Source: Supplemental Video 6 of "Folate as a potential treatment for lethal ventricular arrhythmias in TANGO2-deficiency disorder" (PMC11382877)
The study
The authors make induced pluripotent stem cells from two patients with TANGO2-deficiency disorder, an inherited disease with dangerous heart rhythm crises, turn them into cardiomyocytes (iPSC-CMs), and compare them with matched control lines, using electrical recordings and other tests.

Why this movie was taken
It is one of seven movies documenting the cell lines in culture. It shows "TAN002corr" (apparently the line called TAN002c in the text): cells from patient TAN002, who carries the homozygous TANGO2 variant G154R, with that variant corrected by CRISPR, so it is the isogenic control. The cells are filmed after differentiation into cardiomyocytes and before replating. The image appears to be plain transmitted light, with no fluorescent marker described; the grey-green tint is not a label. Single panel with black side borders. No treatment is mentioned. Day of differentiation, frame interval, magnification and scale are not given, and there is no printed clock or scale bar.

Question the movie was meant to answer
What do the corrected cells look like and do in the dish at this stage, and is any behaviour the same across the field?

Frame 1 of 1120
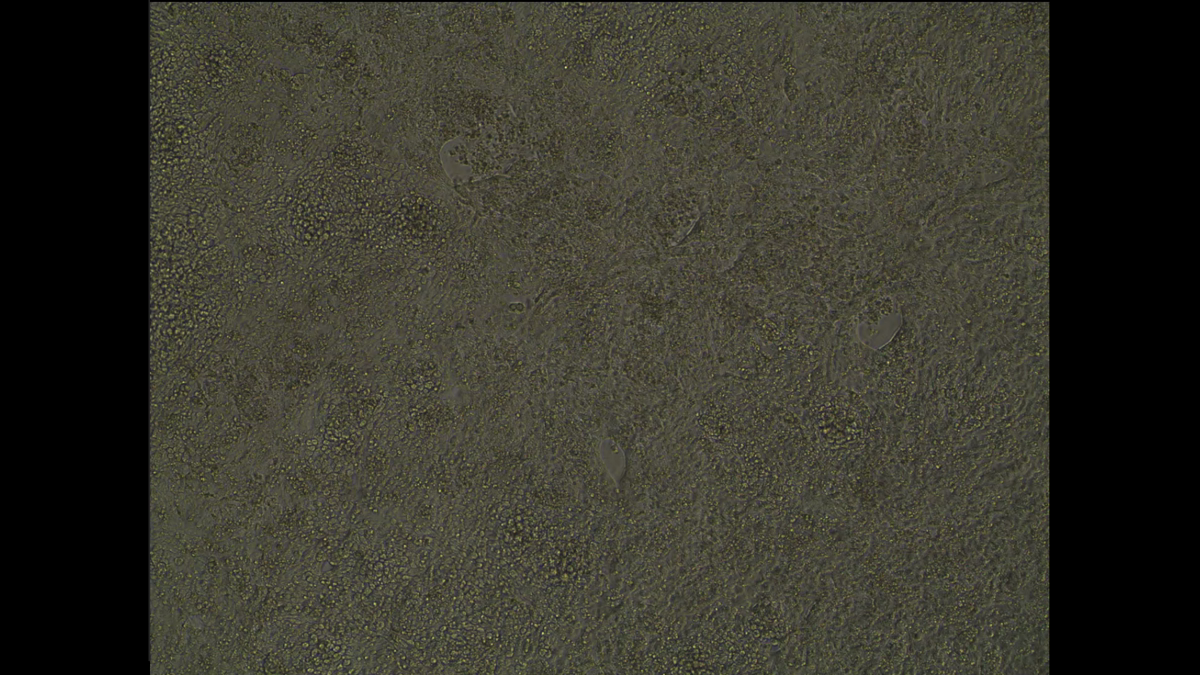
The dish holds a nearly continuous sheet of cardiomyocytes made from patient TAN002's stem cells, with the G154R variant in TANGO2 repaired, so the rest of the patient's genetic background is kept. In iPSC-derived heart cells generally, the membrane depolarizes spontaneously, calcium enters through L-type channels and triggers further release from the sarcoplasmic reticulum, and the sarcomeres shorten. Gap junctions pass the depolarization to neighbours, so a well-coupled sheet can contract almost as one. What TANGO2 does is still debated, with roles proposed in lipid metabolism and membrane trafficking. The movie can test whether the corrected cells beat, and whether the whole field does so together.

At this moment the cells are crowded and almost confluent, but not uniform. Clusters of refractile, cobblestone-like cells sit within a flatter, finely granular sheet; the darker patches are probably thicker, where cells pile up. The contrast is purely optical, so I cannot tell cardiomyocytes from any non-cardiac cells left by differentiation. A few smooth-edged, cell-free gaps interrupt the sheet, perhaps where contractile tension has pulled it apart, though incomplete coverage or cell loss would also explain them. A single frame cannot show whether the cells are contracting or resting; the gap rims and clusters will be useful places to detect shortening.

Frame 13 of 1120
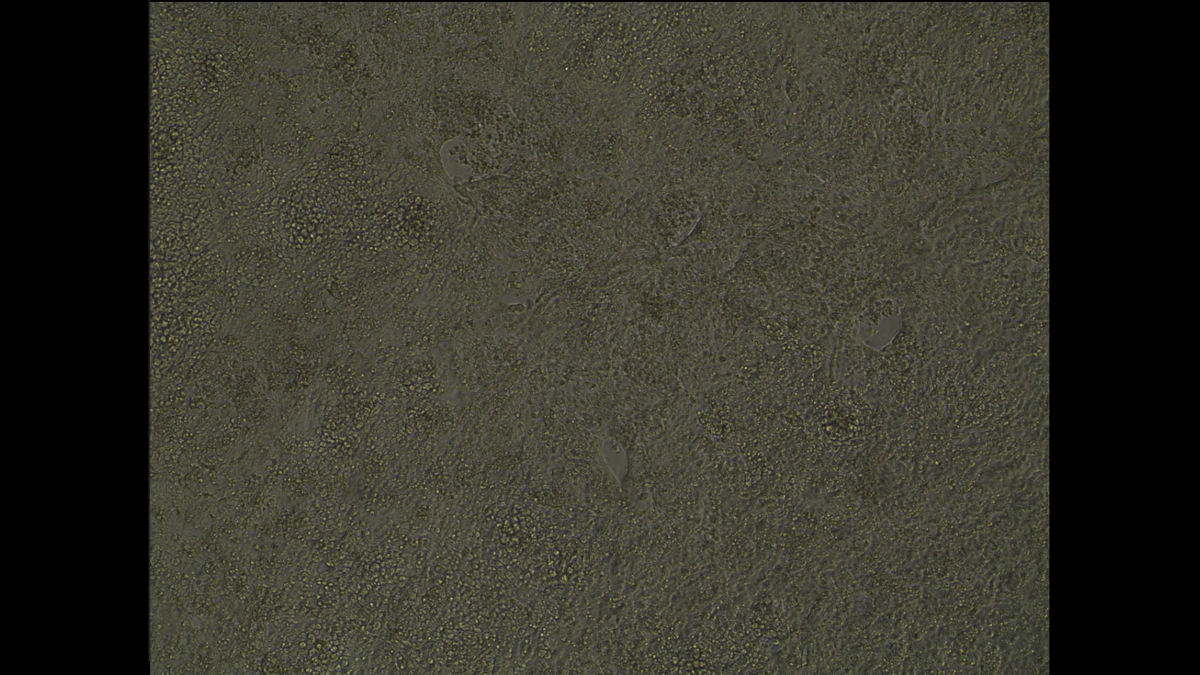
Parts of the sheet are already contracting, but not together. The tissue at the cluster-side edge, well below the cobblestone clusters, shortens during this interval, and so does the far-side edge beyond the far gap, while the middle of the sheet does little. The cobblestone clusters are drawn away from the upper gap: the outer one moves by a good part of a cell's width, the inner one less than half as far. The lower gap shifts slightly the other way, and the upper gap stays put. Motions in different directions rule out drift of the dish.

The clusters are probably being pulled, because tissue beyond the outer one shortens while the tissue between the two clusters lengthens. Contraction at two edges and not in between could mean that excitation reaches different regions at different times, or that only some regions contract strongly. The corrected cells therefore beat at least regionally. The gaps' stable outlines argue against ongoing tearing, though not against earlier tension having opened them.

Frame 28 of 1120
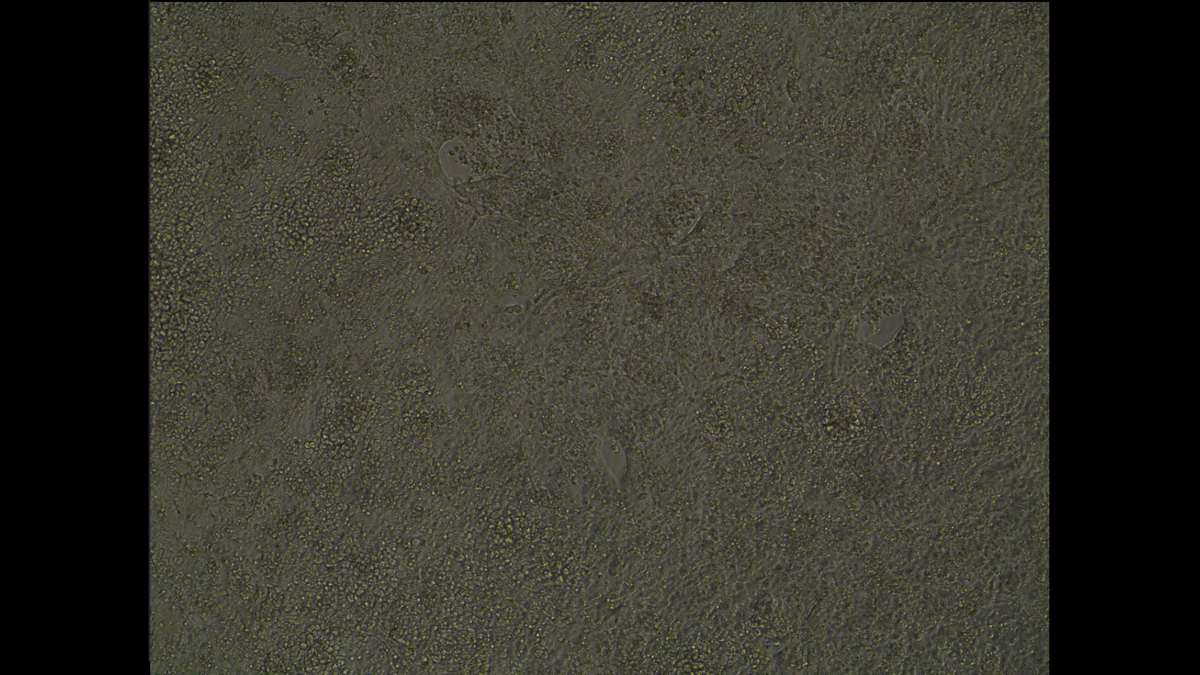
A front of contraction is now moving into the cobblestone region from the cluster-side edge. Tissue below and beyond the clusters shortens first, and shortening reaches the outer cluster only near the end of this interval. Until then the clusters are dragged further from the upper gap, the outer one about twice as far as the inner, so the tissue between them is stretched. The gap rim follows only slightly. On the far side of the dish a second shortening front runs along the upper part of the sheet toward the middle.

Such an ordered advance is what neighbouring cells would produce if each excited the next through gap junctions, with calcium release and sarcomere shortening following locally. The clusters' outward movement is therefore mostly passive: earlier-activated neighbours pull on cells that have not yet contracted. The changed contrast of their outlines fits stretch and then thickening, though focus could contribute. Without voltage or calcium signals, a mechanical pull triggering the next cells cannot be excluded.

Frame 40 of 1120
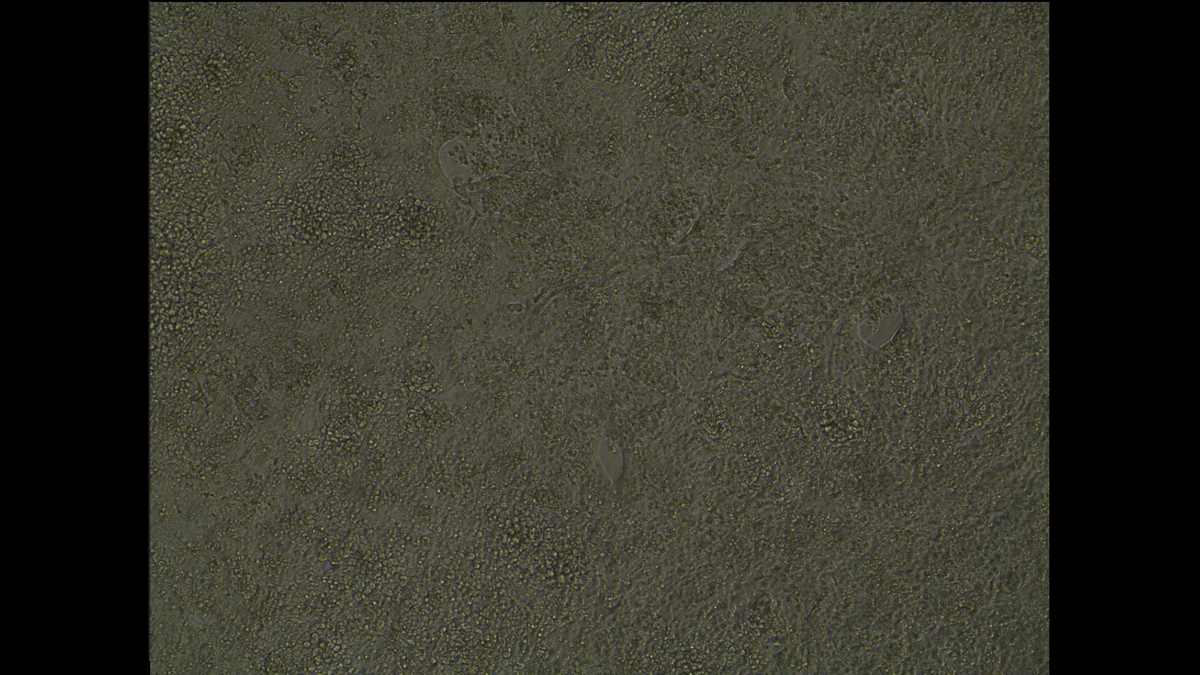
The cobblestone region is now contracting itself, and this is what brings the clusters back toward the upper gap. The return is quick, within about twelve frames, and as the clusters come back the tissue between them shortens by about 8%. The gap rim moves much less, so the cells between the clusters and the firmer tissue near the gap are probably pulling against that anchor. Recoil of relaxing neighbours on the cluster-side edge may add to it, since they lengthen over the same period.

The lower cobblestone clusters follow a little later, then the lower gap is drawn sideways as a unit with little change in width. This order continues the front seen earlier: shortening passes from the cluster-side edge through the clusters to the middle of the sheet, where it meets the front arriving along the upper part. The far gap's nearer edge moves slightly toward mid-sheet, opposite to the clusters, which again excludes drift. The delay between regions is too orderly for uneven pull alone, so spreading excitation is the likelier cause.

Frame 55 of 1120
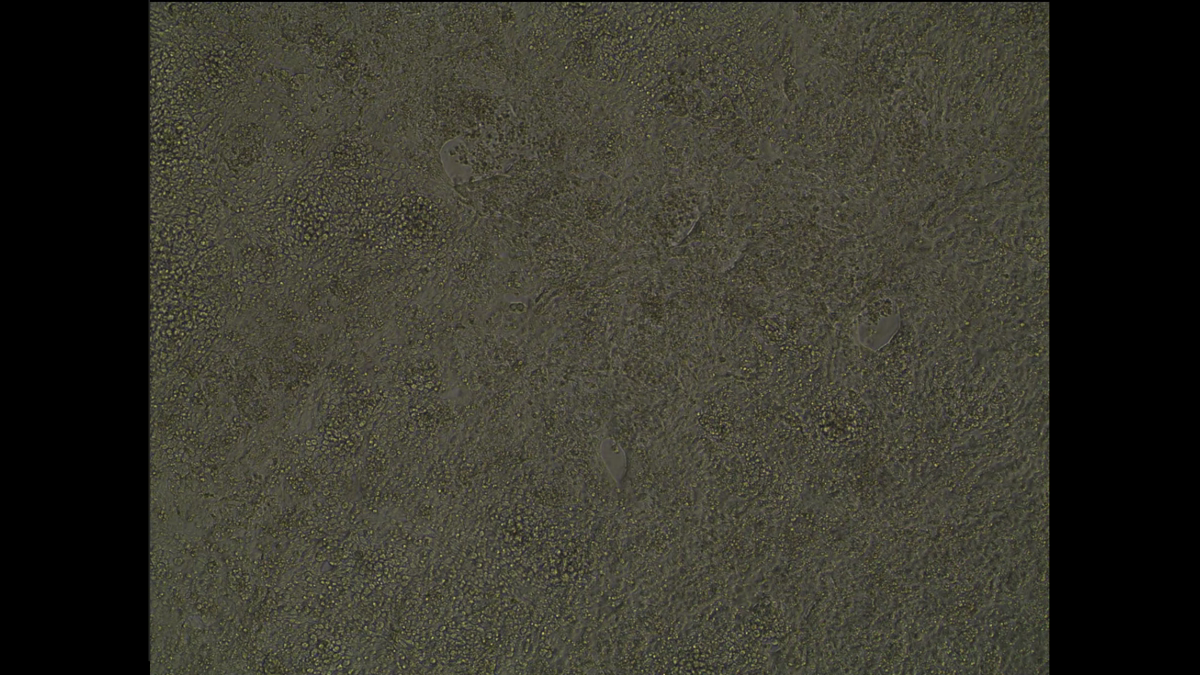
The contraction front has crossed the middle of the sheet and now reaches the far side. Shortening passes the cobblestone cluster beneath the far gap, then the tissue around that gap, and arrives near the far edge by the end of this interval. The far gap's nearer edge is drawn toward mid-sheet as the cells beside it contract, which makes its outline look more angular.

The cobblestone clusters meanwhile hold their recovered position near the upper gap and only begin to slip away again late on. Because that position is the shortened state, the slip is probably the start of relaxation and not a second contraction: calcium is being cleared, crossbridges detach and the tissue lengthens. The first regions to shorten are thus relaxing while the last are just contracting. The far side lags the cluster side by most of the time since the front entered, so the beat is a travelling wave and not a simultaneous twitch. One passage cannot yet show whether the wave repeats.

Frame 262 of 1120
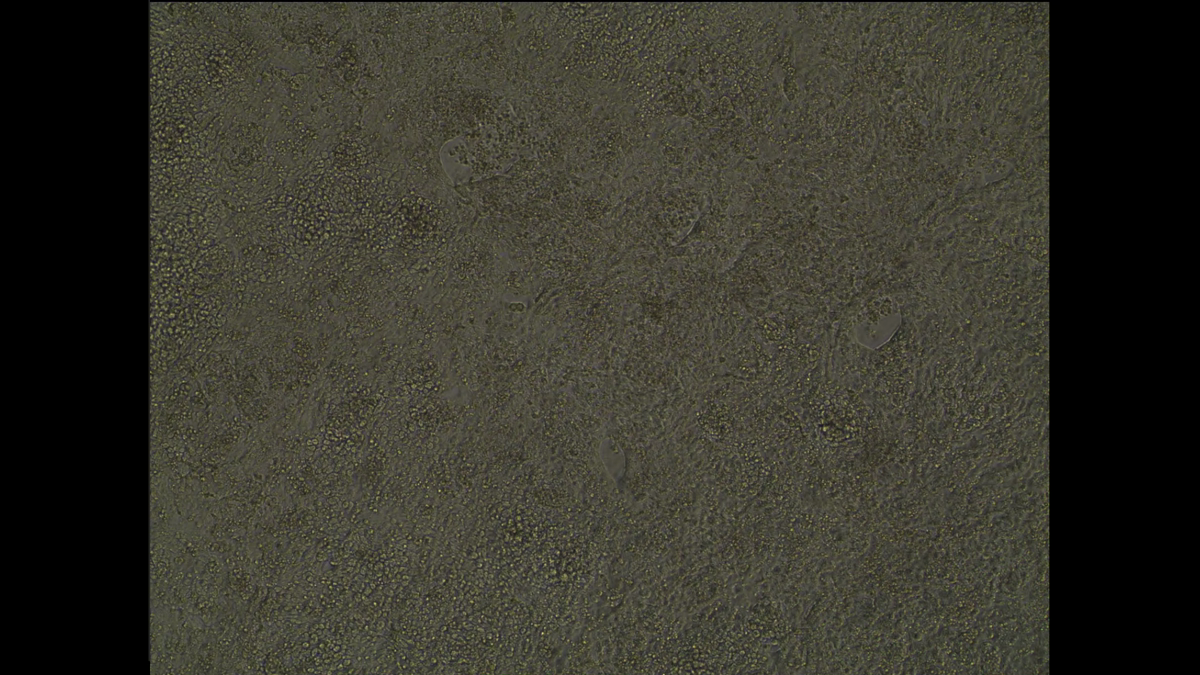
The contraction wave repeats steadily: about four beats have passed since the previous note, one roughly every 54 frames on the cluster side, which settles that this is a rhythm. Each time shortening enters at the cluster-side edge, passes the cobblestone clusters, crosses the middle and reaches the far side, then turns back along the upper part of the sheet. In each cycle the clusters slip slowly away from the upper gap, snap back as their own tissue shortens, and stay near the gap for a while. That held phase is the contracted state, probably with calcium still high.

The far side follows every beat but not evenly: its intervals alternate between about 48 and 59 frames while the clusters stay regular. The delay between clusters and far gap therefore changes from beat to beat. Conduction recovering incompletely after each beat could cause this, as could alternating calcium release; motion cannot tell which. The far gap is pulled toward mid-sheet much as at the previous note, and I see no new tearing.

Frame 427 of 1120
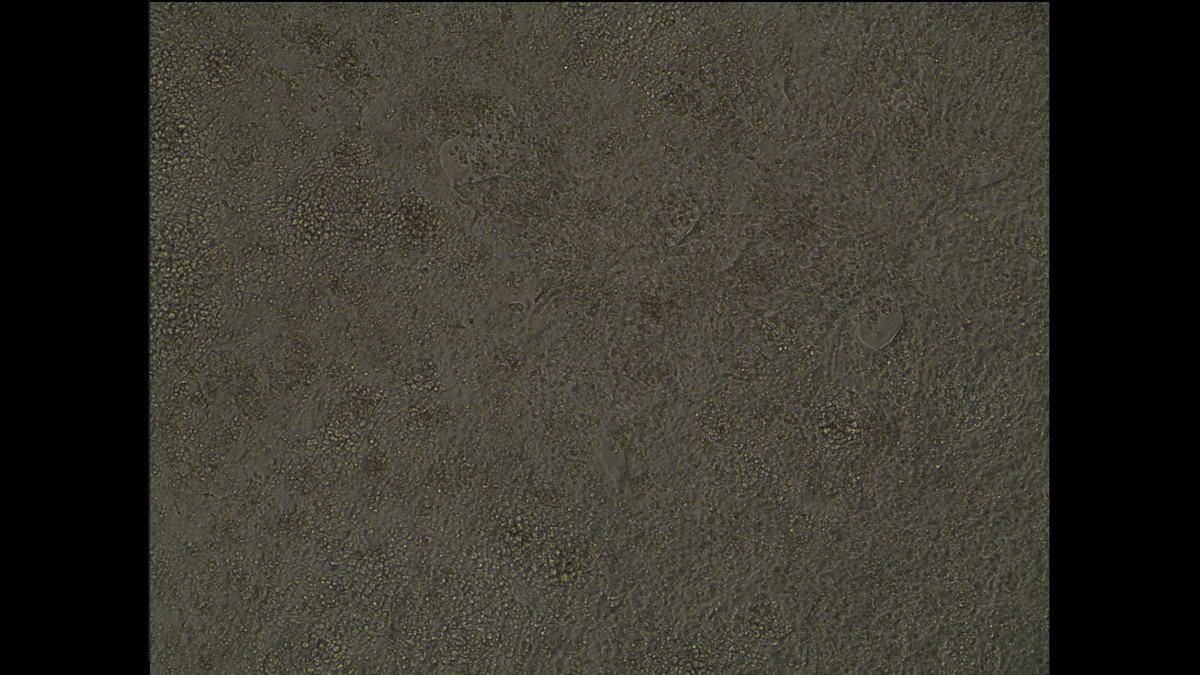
The corrected cardiomyocytes keep beating without visibly altering their sheet. About three more waves have passed, and the cobblestone clusters swing as far as at the start: the outer one moves more than a cell's width, the inner one about half as far, and both recover. The clusters and gaps return to nearly the same positions, so each stretch is recovered elastically and does not add up to creep, tearing or detachment. That fits intact cell-cell junctions and matrix attachments, and cells that still have enough ATP to detach crossbridges and pump calcium back into stores.

The clusters are at almost exactly the same stage of the beat as at the previous note, yet the far gap has not been pulled toward mid-sheet this time. This is one of the slower passages, in which the front reaches the far side several frames later. Steady beating at the clusters therefore hides alternating timing downstream. None of this tests the metabolic stress that often precipitates crises in patients, nor shows that correcting G154R is responsible.

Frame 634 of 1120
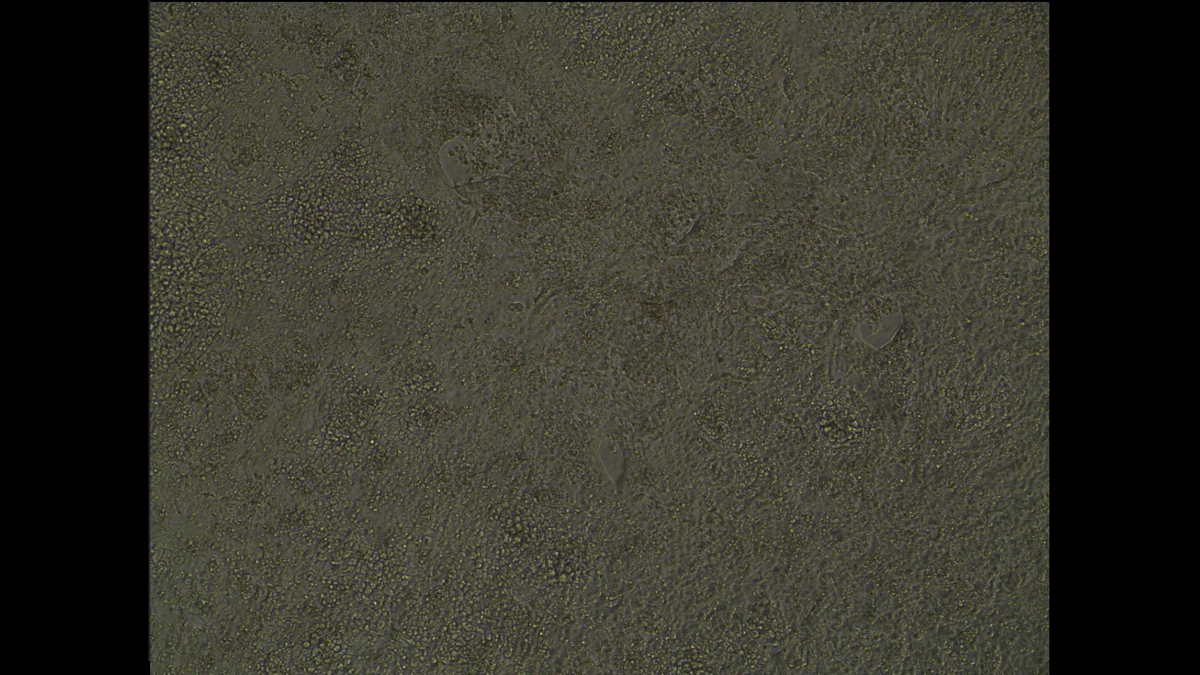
The corrected cardiomyocytes have beaten about four more times, and the sheet is at an intermediate moment of the wave. The cobblestone clusters have just completed a full-sized swing and snapped back toward the upper gap, so their own tissue is shortened. The far gap has not yet been drawn toward mid-sheet, because this is again one of the slower passages and the front has not reached it.

The mismatch between clusters and far side therefore comes from timing: regions reach the same mechanical state one after another. Differences in stiffness or attachment may shape how far each moves, but they would not by themselves produce an ordered sweep that repeats with every beat. The lower gap has shifted as a unit toward the cluster side, as the tissue on that side shortens, with little change in its own width. Gap rims that looked faint before are distinct again, which is probably focus. I see no convincing new tear or detachment.

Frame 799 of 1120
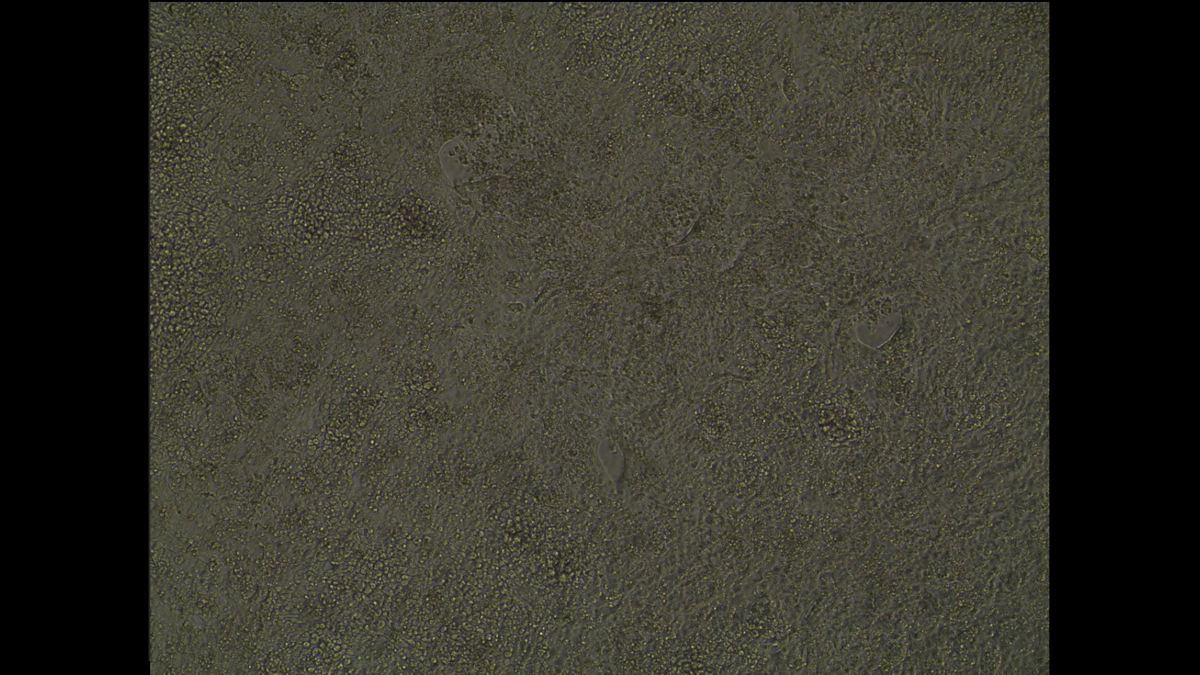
The corrected cardiomyocytes have beaten about three more times, and the clusters are at the same stage as at the previous note: back near the upper gap, with their tissue shortened. In the latest cycle they were first dragged away, the outer cluster about twice as far as the inner, then returned quickly as the front passed through them. The amplitude is unchanged, so relaxation between beats remains complete enough, which probably means calcium is still being cleared and ATP is sufficient.

The far side is not in the same state, however. The far gap's nearer edge is already being drawn toward mid-sheet, whereas at the previous note, with the clusters in the same place, it was not. This is one of the faster passages, so the front has reached the far side sooner. The same position of one region thus goes with two different states of another, depending on which of the two alternating beats is under way. The gaps have not grown, so repeated loading has not detectably loosened the sheet.

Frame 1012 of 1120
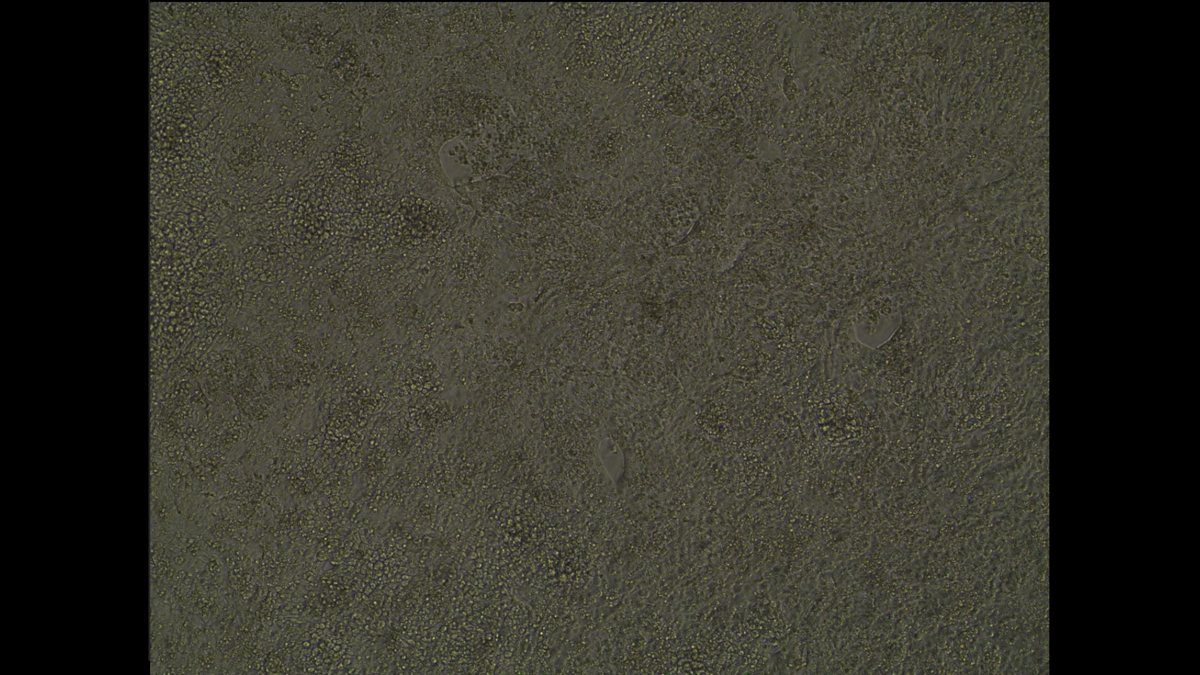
The corrected cardiomyocytes are still contracting in waves, and their sheet is intact after about four more beats. In the latest cycle the cobblestone clusters are drawn away from the upper gap and then recover, the inner one moving about half as far as the outer. The tissue between them is briefly stretched while cells beyond the outer cluster shorten, and then contracts itself. Firmer attachment near the gap probably resists the pull, since its rim moves far less.

The far gap again has its nearer edge drawn toward mid-sheet, much as at the previous note. The agreement is expected: four beats separate the two views, so an alternating far side is back on the same kind of beat, the faster passage. This supports a stable two-beat pattern over random variation in conduction. The fainter rims are probably focus. I see no visible tearing or lasting remodelling.

